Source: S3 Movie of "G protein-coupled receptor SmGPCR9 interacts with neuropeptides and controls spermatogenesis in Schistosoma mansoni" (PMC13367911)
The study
The authors use double-stranded RNA (dsRNA) to knock down the receptor gene Smgpcr9 or the neuropeptide genes Smnpp26 or Smnpp41 in adult male-female couples kept in culture for 15 days, and check body form, motility, pairing, eggs, gonads and stem cells.

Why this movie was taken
It is one of five short clips, one per condition (three target genes, irrelevant ampR dsRNA, untreated). This one shows couples on day 6 of treatment with Smnpp41 dsRNA (15 µg/mL, medium and dsRNA renewed every 2 to 3 days). Single greyscale view, apparently bright-field, with no fluorescent marker. In a couple, the female lies in a ventral groove of the male. The arrow in the first frame is a computer mouse pointer. No clock or scale bar is visible in the two frames seen; frame interval and playback speed are not stated. Whether the view is one continuous field is unsure.

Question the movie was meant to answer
What do the couples' body shape and movement look like after 6 days of Smnpp41 dsRNA treatment?

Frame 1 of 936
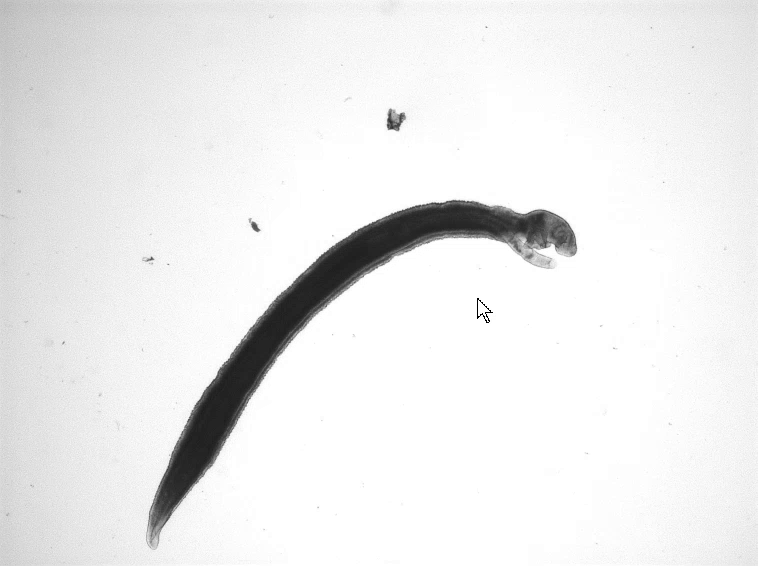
A *Schistosoma mansoni* couple works as two animals joined by muscle: the male folds his body walls into a ventral groove that holds the thinner female, and in other work this lasting contact is needed for her sexual maturation and egg laying. His suckers grip, while circular, longitudinal and diagonal muscle layers under the tegument bend and lengthen the body, driven by paired cerebral ganglia and nerve cords. Neuropeptides, often acting through G protein-coupled receptors, tune such circuits and can also influence the gonads. Here, Smnpp41 dsRNA should have been lowering that transcript for six days, though how much peptide remains cannot be seen.

The worm is elongated and gently arched, tapering to an intact tail, with no tight coil or visible tegument damage. The fine bumps along its edge fit the male's tubercles. The trunk blocks light because it is thick and probably contains pigmented gut, with the female folded inside. The thin, pale process emerging behind the head is probably her anterior end, which would mean the pair is still joined, but the male's stalked ventral sucker could look similar. A single frame shows posture; muscle activity and any knockdown effect need later frames and the control clips.

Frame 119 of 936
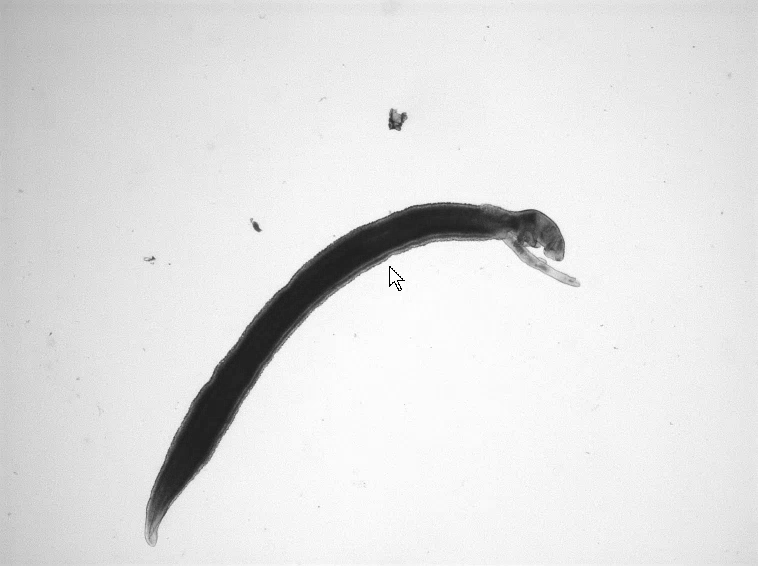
Both partners are moving, but differently: the female probes out of the groove while the male holds his arched posture and works his body wall in place. The slender process lengthens markedly, swings away from the male's head, then back beside it, and ends up reaching past his head. A stalked ventral sucker would hardly stretch and steer this way, so this strengthens the reading that it is the female's anterior end and that the pair is still joined. She probably thins and extends it by circular-muscle contraction against her incompressible tissues, while longitudinal muscles on alternate sides steer it. She may also be sliding forward, as her hidden trunk cannot be followed.

Shallow bulges and constrictions shift along the male's trunk, and his tail sways slightly, consistent with local body-wall contractions, though he barely travels. Neuromuscular drive therefore persists at day 6 in both worms; whether it is weaker or stronger than normal needs the control clips.

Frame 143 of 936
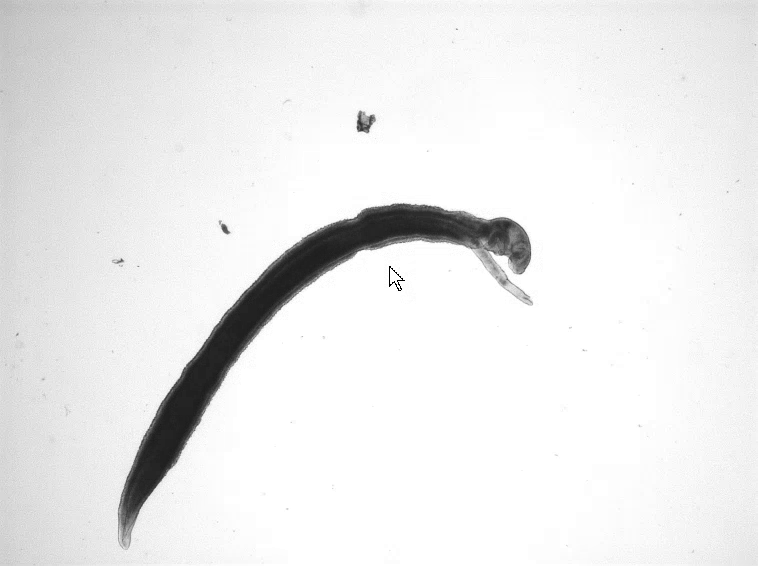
The pair stays coupled and active in place: the female steers her anterior end away from the male's head while he curls that head further toward his ventral side. Her exposed part first lies beside his head, then swings off it from about the middle of the interval and ends slightly bent, with no clear further lengthening. This looks more like unequal longitudinal-muscle contraction on her two sides than the circular-muscle elongation inferred earlier. His head becomes more hooked, probably by ventral longitudinal contraction, which could be a search for something to grip; no sucker attachment is seen.

Along the male's trunk, one indentation persists in the rear half while others flatten, and a new step forms in the front third. Local wall contractions thus come and go, without a clear travelling wave. The couple's apparent displacement is mostly shared by nearby debris, so it is field movement rather than crawling.

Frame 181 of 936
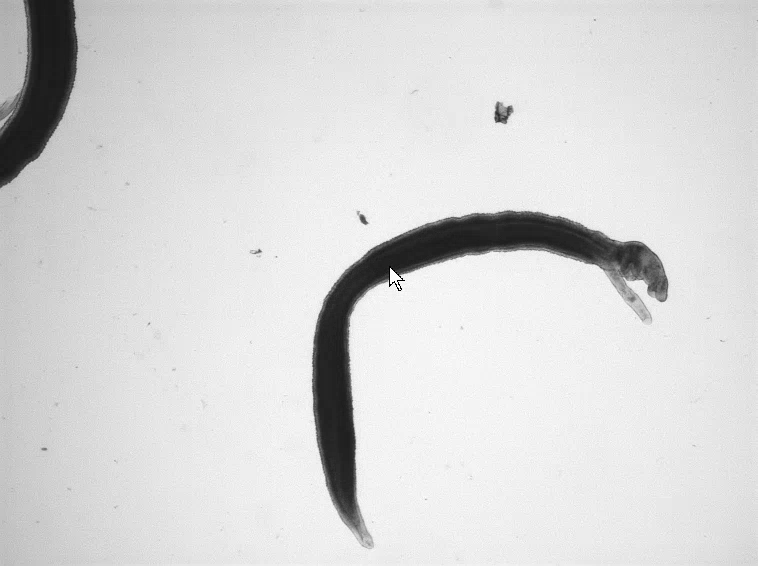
The male switches from local wall contractions to a whole-body bend, folding the pair from a gentle arch to roughly a right angle. He barely changes posture at first, then over about the second half of the interval his rear body swings toward the head, and the tail tip hooks the same way. The bend starts near the front third, where the earlier step smooths out, and its sharpest point shifts back toward mid-body. This weakens my earlier view that no contraction travels along him. Longitudinal muscle on the concave, probably ventral, side likely shortens while the opposite side relaxes; the female inside bends with him and may add force.

His head partly uncurls, while her still-exposed anterior end becomes blunter, consistent with slight longitudinal shortening. The pair therefore remains joined and can still make a large, coordinated bend on day 6. A second worm, perhaps another couple, enters only because the field moves.

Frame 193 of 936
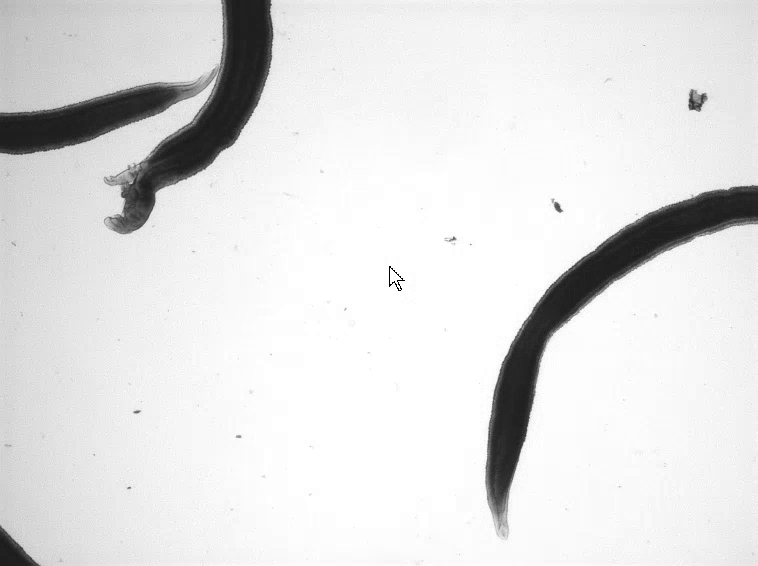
The first couple reverses its sharp fold: the right angle opens into a looser arc as the rear body swings away from the head. Measured against the debris, the front trunk hardly moves, so this is real bending, separate from the field movement. The sharpest point also shifts further toward the tail, leaving a small crease on the concave side with a slightly thicker stretch behind it. This strengthens the idea of a bend passing backward. Longitudinal muscle in the concave wall probably relaxes in front while shortening further back, with opposing muscle helping the worm to straighten. The female's anterior end leaves view with the male's head, so her part cannot be followed.

The second worm now shows a hooked head, with a pale, irregular process at its neck that could be a ventral sucker or a female's anterior end. A third worm's tapered tip lies against its trunk, either touching or merely overlapping; both largely hold their posture.

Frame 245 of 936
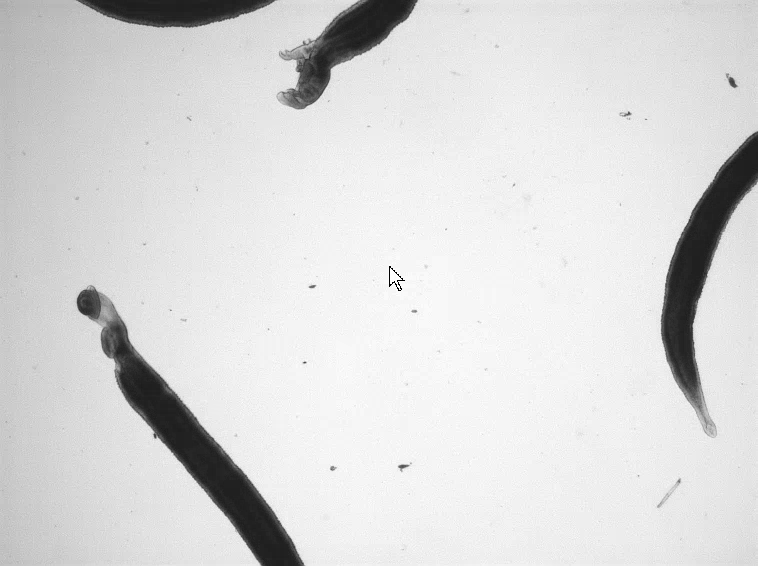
The first couple carries its bend right to the tail and then releases it. The fold moves behind mid-body, with a brief constriction ahead of a thicker stretch, and the rear body curls further toward the concave side for about the first two-thirds of the interval. The curl then opens quickly into a shallow arc, leaving the pale tail tip slightly drawn out. This supports a backward-passing sequence: longitudinal muscle shortens progressively further back on the concave side, then relaxes, perhaps with opposing muscle pulling. The debris shows little net travel, so the bend produces posture change rather than clear crawling.

The second and third worms largely hold still, their contact persisting until it leaves view. A fourth worm, brought in by field movement, turns its cup-like tip, probably the oral sucker, from edge-on to face-on while its trunk stays put. The lobe at its neck is probably the ventral sucker; no female is visible there. Activity therefore differs between worms on day 6.

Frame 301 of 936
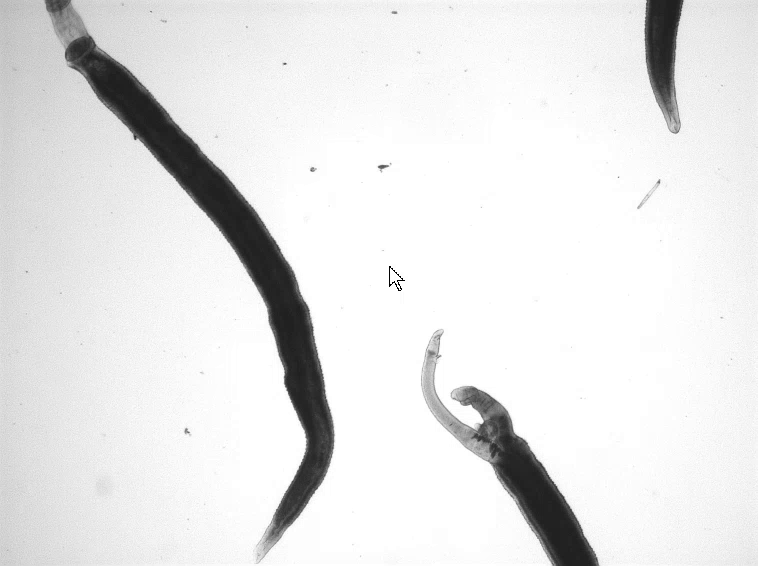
The fourth worm reaches forward with its head while its trunk keeps contracting in place. Its oral sucker first turns from face-on to edge-on, then in roughly the last third the pale neck between the suckers lengthens and the ventral sucker tilts into a forward-facing ring. Circular muscle probably squeezes the neck longer. This could be the reach phase of crawling, but no attachment is seen, and the trunk holds station against the debris. Behind, its mid-body kink softens, dents form in the rear half, and the tail bends toward the ventral-sucker side, a sequence resembling the first couple's.

A newly visible couple is clearly joined: the female's long, thin anterior end emerges behind the male's head, with a small bump near its tip that fits her ventral sucker. She straightens her hooked tip while he lifts his head from her, opening a gap between them. The partners thus still steer separately on day 6. The first couple's tail only swings slightly.

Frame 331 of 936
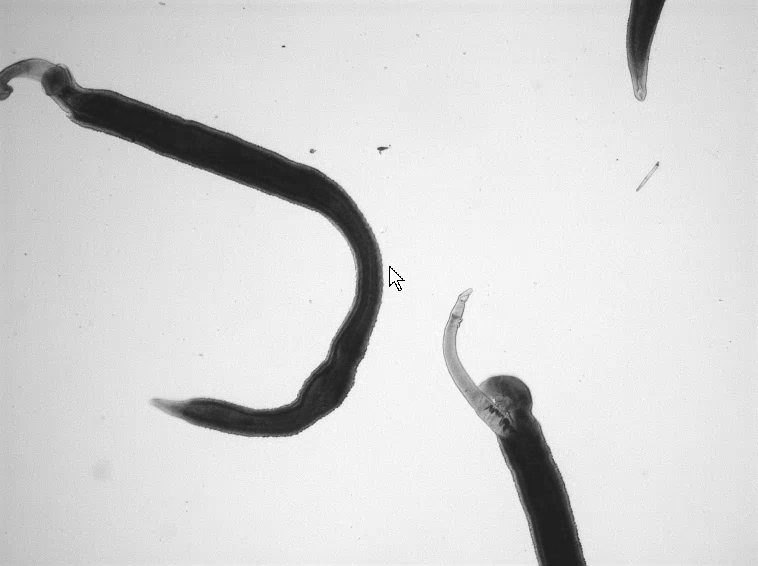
The fourth worm folds from a shallow arc into a deep hook toward its ventral-sucker side, then holds it. The fold forms within about the first third of the interval: its tail already bent, its mid-body curves next and its rear body swings beneath the front trunk. This weakens the comparison with the first couple, because here the bend does not pass backward. Ventral longitudinal muscle probably shortens across mid-body, then keeps enough tone to hold the shape. The mid-trunk also thins and the worm looks somewhat longer, which suggests circular-muscle squeezing. A swelling in the rear half persists, first sharpening and then softening, and the pale neck arches to a hooked head.

In the neighbouring couple, the male reverses his reach, progressively curling his head into a dome over the point where the female emerges. She barely changes posture, so his head movement is his own. He may be re-gripping her, but no sucker attachment is visible. Day-6 worms can therefore both generate and sustain strong bends.

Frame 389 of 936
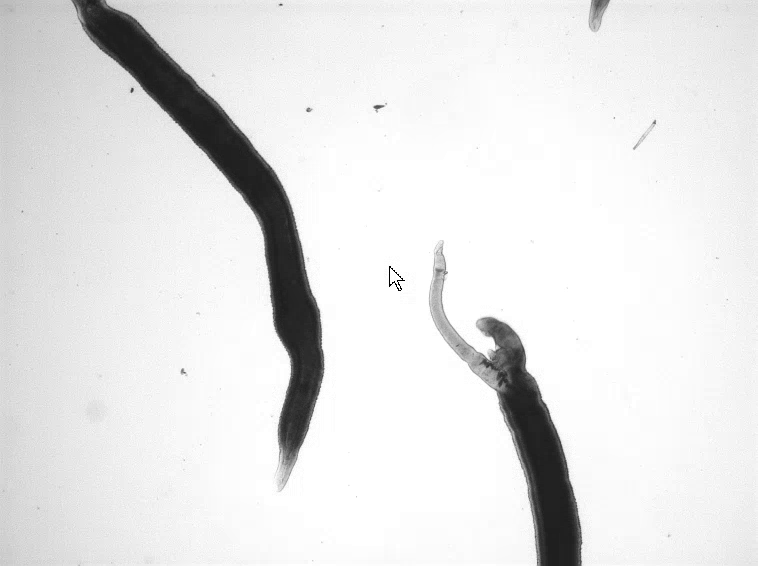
The fourth worm releases the hook it was holding and unfolds into a shallow bend, mostly over the first half of the interval. Front and rear trunk swing apart together while the debris stays nearly still, so the opening is muscular rather than field movement. A weakened bend remains near mid-body, supporting a standing contraction instead of a backward-passing one: ventral longitudinal muscle probably relaxes, with dorsal muscle helping the body straighten. Afterwards the tail tip draws slightly toward the head and the rear swelling persists behind a slim stretch, suggesting mild longitudinal shortening at the rear.

In the neighbouring couple, the male lifts his domed head off the female early, then holds it as an open hook, with a small inner lobe that is probably his ventral sucker. She holds almost the same arc and stays in the groove. The re-gripping I suggested, if it occurred, was brief. Dark flecks where she emerges fit pigmented gut contents. On day 6, strong bends are therefore reversible and pairing survives the male's head movements.

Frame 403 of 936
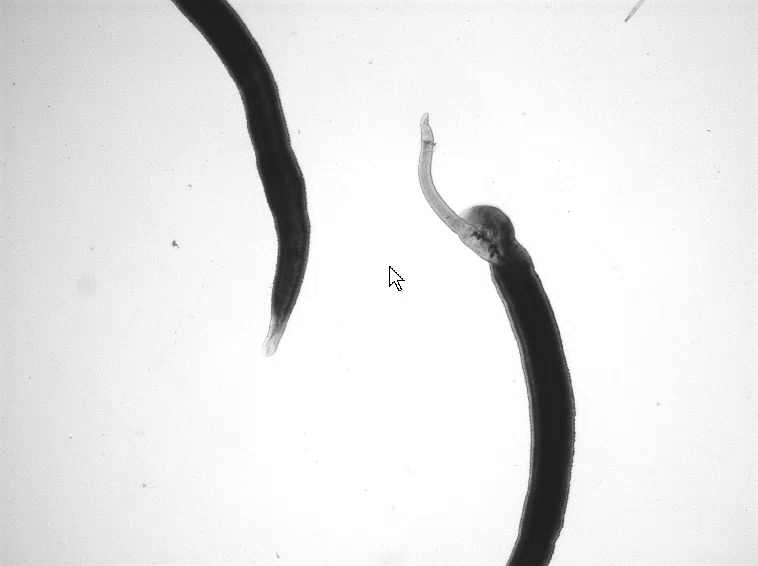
The male in the neighbouring couple closes his head back onto the female, repeating the dome-to-hook-to-dome cycle begun earlier. The hook tightens slightly at first, then snaps shut within about two frames near mid-interval and holds. Ventral longitudinal muscle in his forebody probably shortens quickly and then keeps its tone. His head now overlaps her where she emerges, which revives the idea of brief re-gripping, although exploratory bending fits too because sucker attachment stays hidden. She keeps the same arc and exposed length, and both partners shift with the debris, so his curl neither pulls her out nor draws her in.

The fourth worm continues to relax: its mid-body bend eases, and the rear swelling and the slim stretch behind it blend into a smoother outline. The local wall contraction is probably fading, while the tail tip draws in slightly. On day 6, fast head movements thus coexist with slow trunk relaxation and stable pairing.

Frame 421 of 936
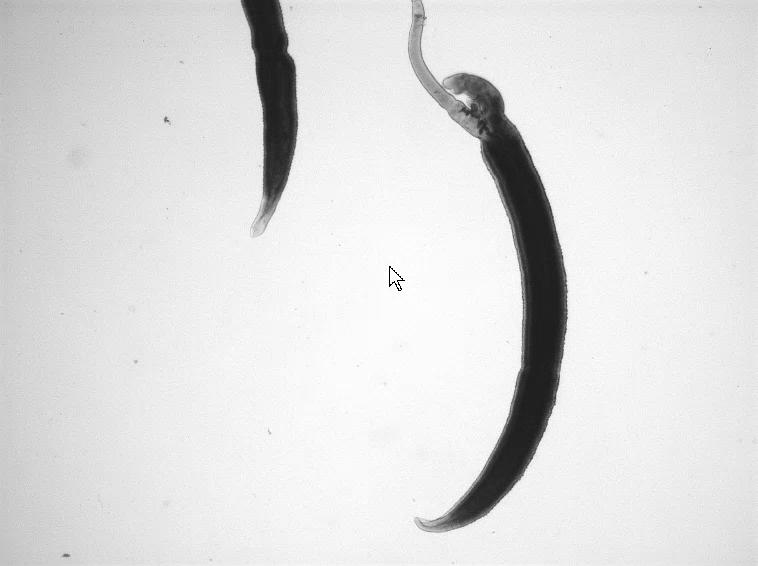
The neighbouring male holds his closed head against the female for most of the interval, then lifts it off again, making this a repeated close-hold-release cycle. The dome barely changes until a small gap appears beside her late on, and within the last few frames his head opens into a slender hook. Ventral longitudinal muscle in his forebody is probably relaxing while dorsal muscle lifts the head. Her arc and exposed length stay the same and she is not tugged, so any oral-sucker grip was weak or already released; exploratory bending is now at least as likely as re-gripping. His trunk, now visible to its tail, forms one smooth arc ending in a small hook, and holding her evidently does not depend on his head.

The fourth worm's wall contraction was not simply fading, as I suggested: the step at its rear swelling sharpens into a notch at the same body level, probably from renewed circular-muscle squeezing, while its tail holds station against the debris.

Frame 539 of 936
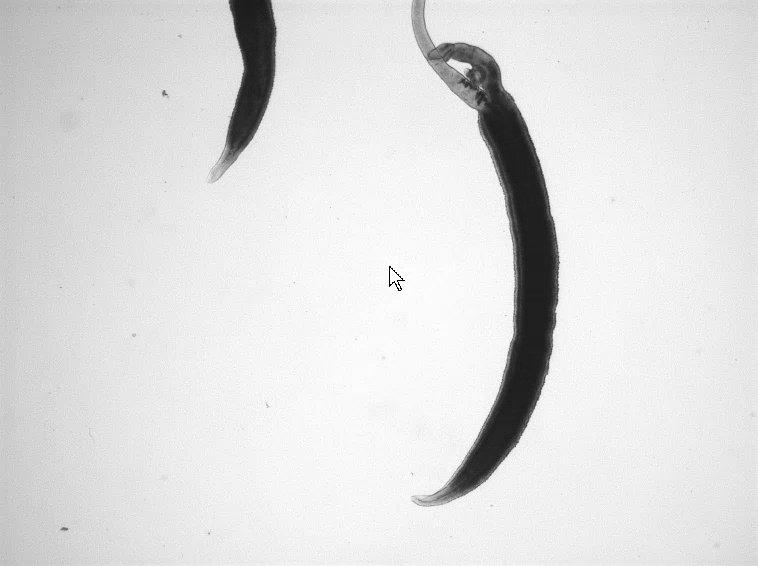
The neighbouring male keeps testing his partner with his head, touching and leaving her more than once. His open hook first swings until its tip rests against her, then lifts away again. It closes into a dome around mid-interval, and for about the next quarter of the interval his tip lies right across her, projecting past her far side. It then draws back to her near edge, further toward her head than the dome had covered, while his neck arches up and opens a gap above his ring-like ventral sucker. Because the tip slides back as the neck lifts, nothing here shows an oral-sucker grip; repeated contact or exploratory bending explains it as well. She keeps her arc and is not tugged. Shallow steps reappear along his rear trunk, probably local wall contractions.

The fourth worm sweeps its rear body away from the couple until the tail lies nearly sideways, then swings it partly back, faster, while the debris stays almost still. Longitudinal muscle probably shortens on the concave side, then relaxes as the opposite side pulls.

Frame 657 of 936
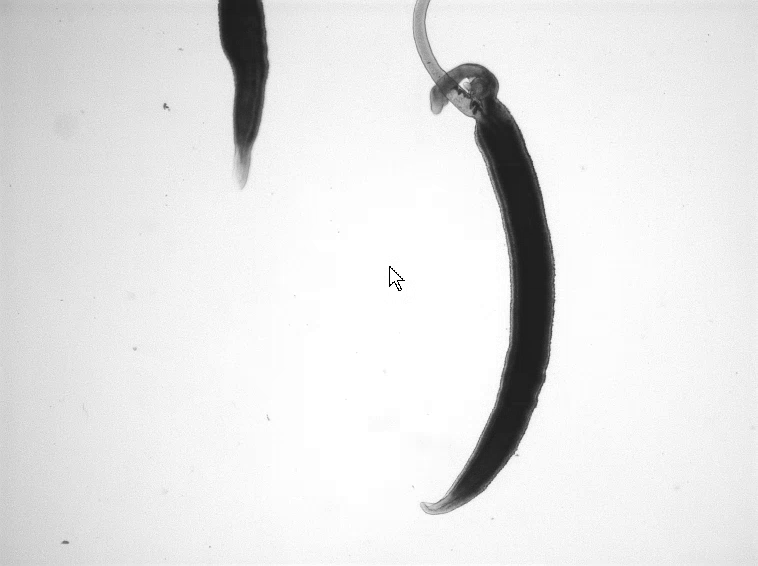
The neighbouring male repeats his head cycle and goes further, ending with his forebody hooked across the female. His tip lies across her for about the first quarter of the interval, withdraws, and lifts clear by about mid-interval, then closes again and in the last part projects well past her far side, curling back toward his tail. Ventral longitudinal muscle probably shortens along the forebody while circular muscle keeps it slender. She keeps her arc and is not pulled when he lifts off. With his tip free beyond her, his oral sucker is not gripping her; sweeping exploration or loose hooking with the whole forebody fits better. His trunk stays steady around her.

The fourth worm's rear first reaches out, long and slim, then draws back and sways before ending nearly straight, with a step where the trunk narrows. The debris barely moves during that reach, so it is the worm's own movement. Alternating circular and longitudinal contraction probably drives it, though sliding of the hidden front could contribute.

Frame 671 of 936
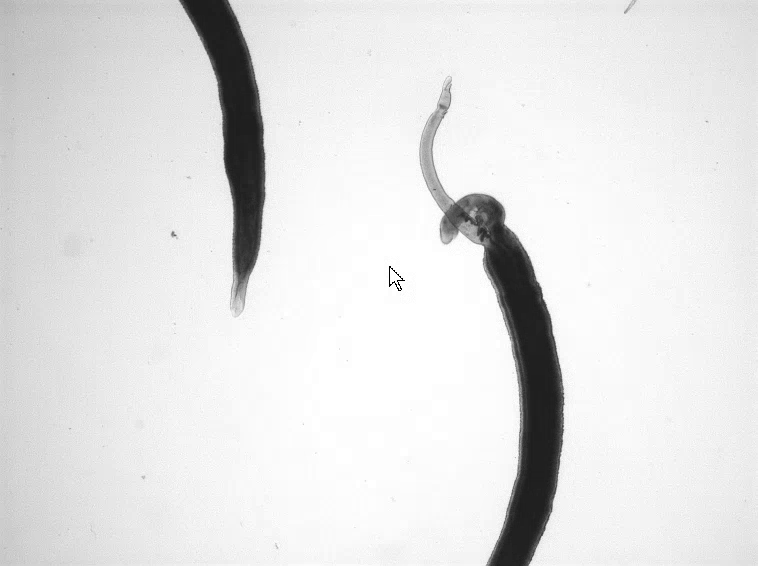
The neighbouring male tightens the hook he had thrown over his partner. His tip stays beyond her far side, while the looped forebody becomes thicker and sinks onto her, closing most of the gap beneath his neck in about the second half of the interval. Longitudinal muscle there probably shortens as circular muscle relaxes. The curl now looks more like a snug hold than sweeping exploration, though sucker attachment is still hidden.

The female's whole exposed front returns to view, with a tapered oral end and a small step behind it that fits her ventral sucker. She keeps her arc and is neither drawn in nor bent, so any force on her is small. A shallow step appears on the male's outer front trunk, probably a local wall contraction.

The fourth worm's constriction softens slightly while its tail nearly holds station against the debris, so the earlier reach has paused. The large displacement of both worms is field movement.

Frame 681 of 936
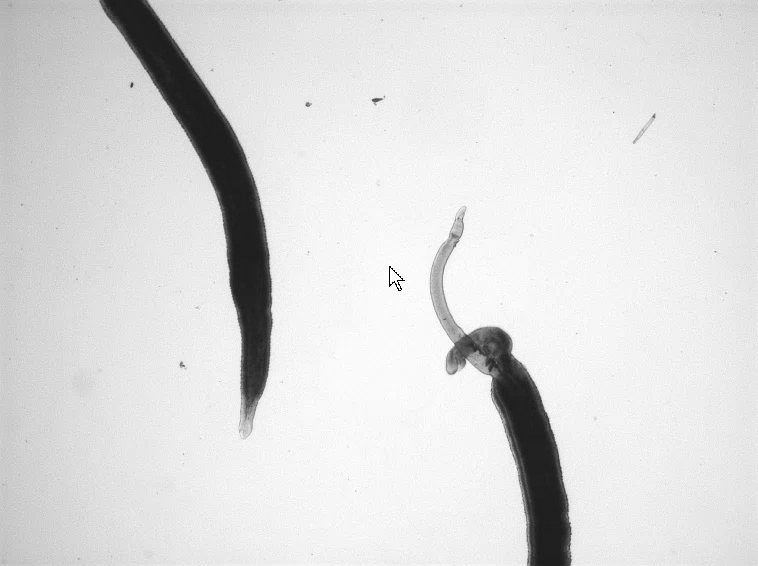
The neighbouring male keeps his forebody looped over the female and closes it fully, so the curl is now a sustained hold. The last pale gap inside the loop disappears by about mid-interval, probably as ventral longitudinal muscle keeps shortening. Beyond her far side, his free tip changes from a smooth lobe to a cleft, two-lobed shape. This is probably his oral sucker folding its rim or turning edge-on, and it weakens the idea that this sucker is gripping her, because it stays clear of her surface.

The female keeps her arc and exposed length, so the loop neither drags her nor visibly squeezes her. A slit shows at her oral end through most of the interval, wider in some frames than others: this is probably the cup of her oral sucker seen from the side, gaping slightly or turning, without visible attachment or feeding.

The fourth worm's constriction stays at the same body level. Its tail draws only slightly toward its head relative to the debris, perhaps by mild longitudinal shortening. The large shared displacement is field movement.

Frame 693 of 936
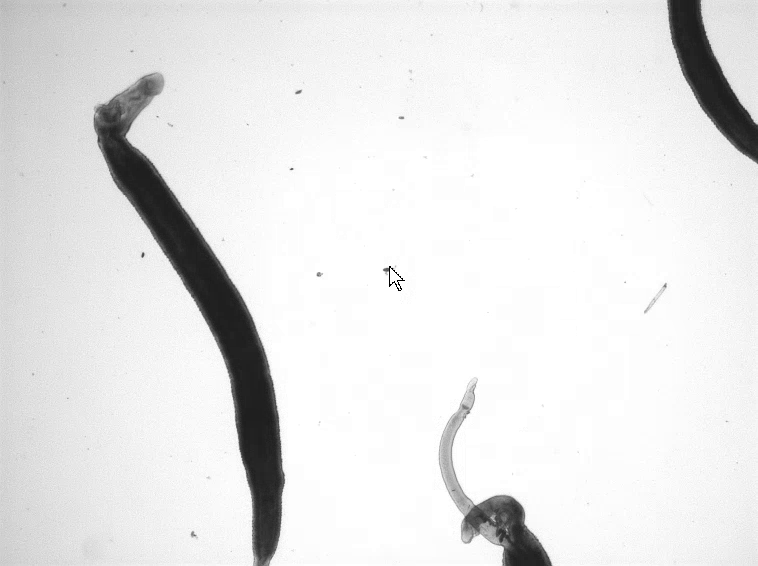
The worms mostly hold their postures over this short interval, so the muscle is keeping tone rather than driving new bends. The fourth worm's head comes back into view, sharply bent at the ventral sucker so that its pale forebody points toward the neighbouring couple. The bend barely changes once visible, probably because longitudinal muscle on its inner side stays shortened. The sucker ring lies near the outer corner, so I cannot tell whether this bend is ventral or dorsal. The dark winding line in the forebody is probably oesophagus. No female emerges there, though one could be hidden in the groove.

The fourth worm's trunk keeps pace with the debris and its constriction stays at nearly the same level, so it is not crawling.

The neighbouring male keeps his loop closed over the female. His free tip loses its clear cleft and looks narrower, probably by turning or folding, while her arc and exposed length persist. Field movement brings back a trunk that is probably the first couple's, because it lies where that couple lay among the same debris; it is now bowed into a strong curve instead of the shallow arc it held when last seen.

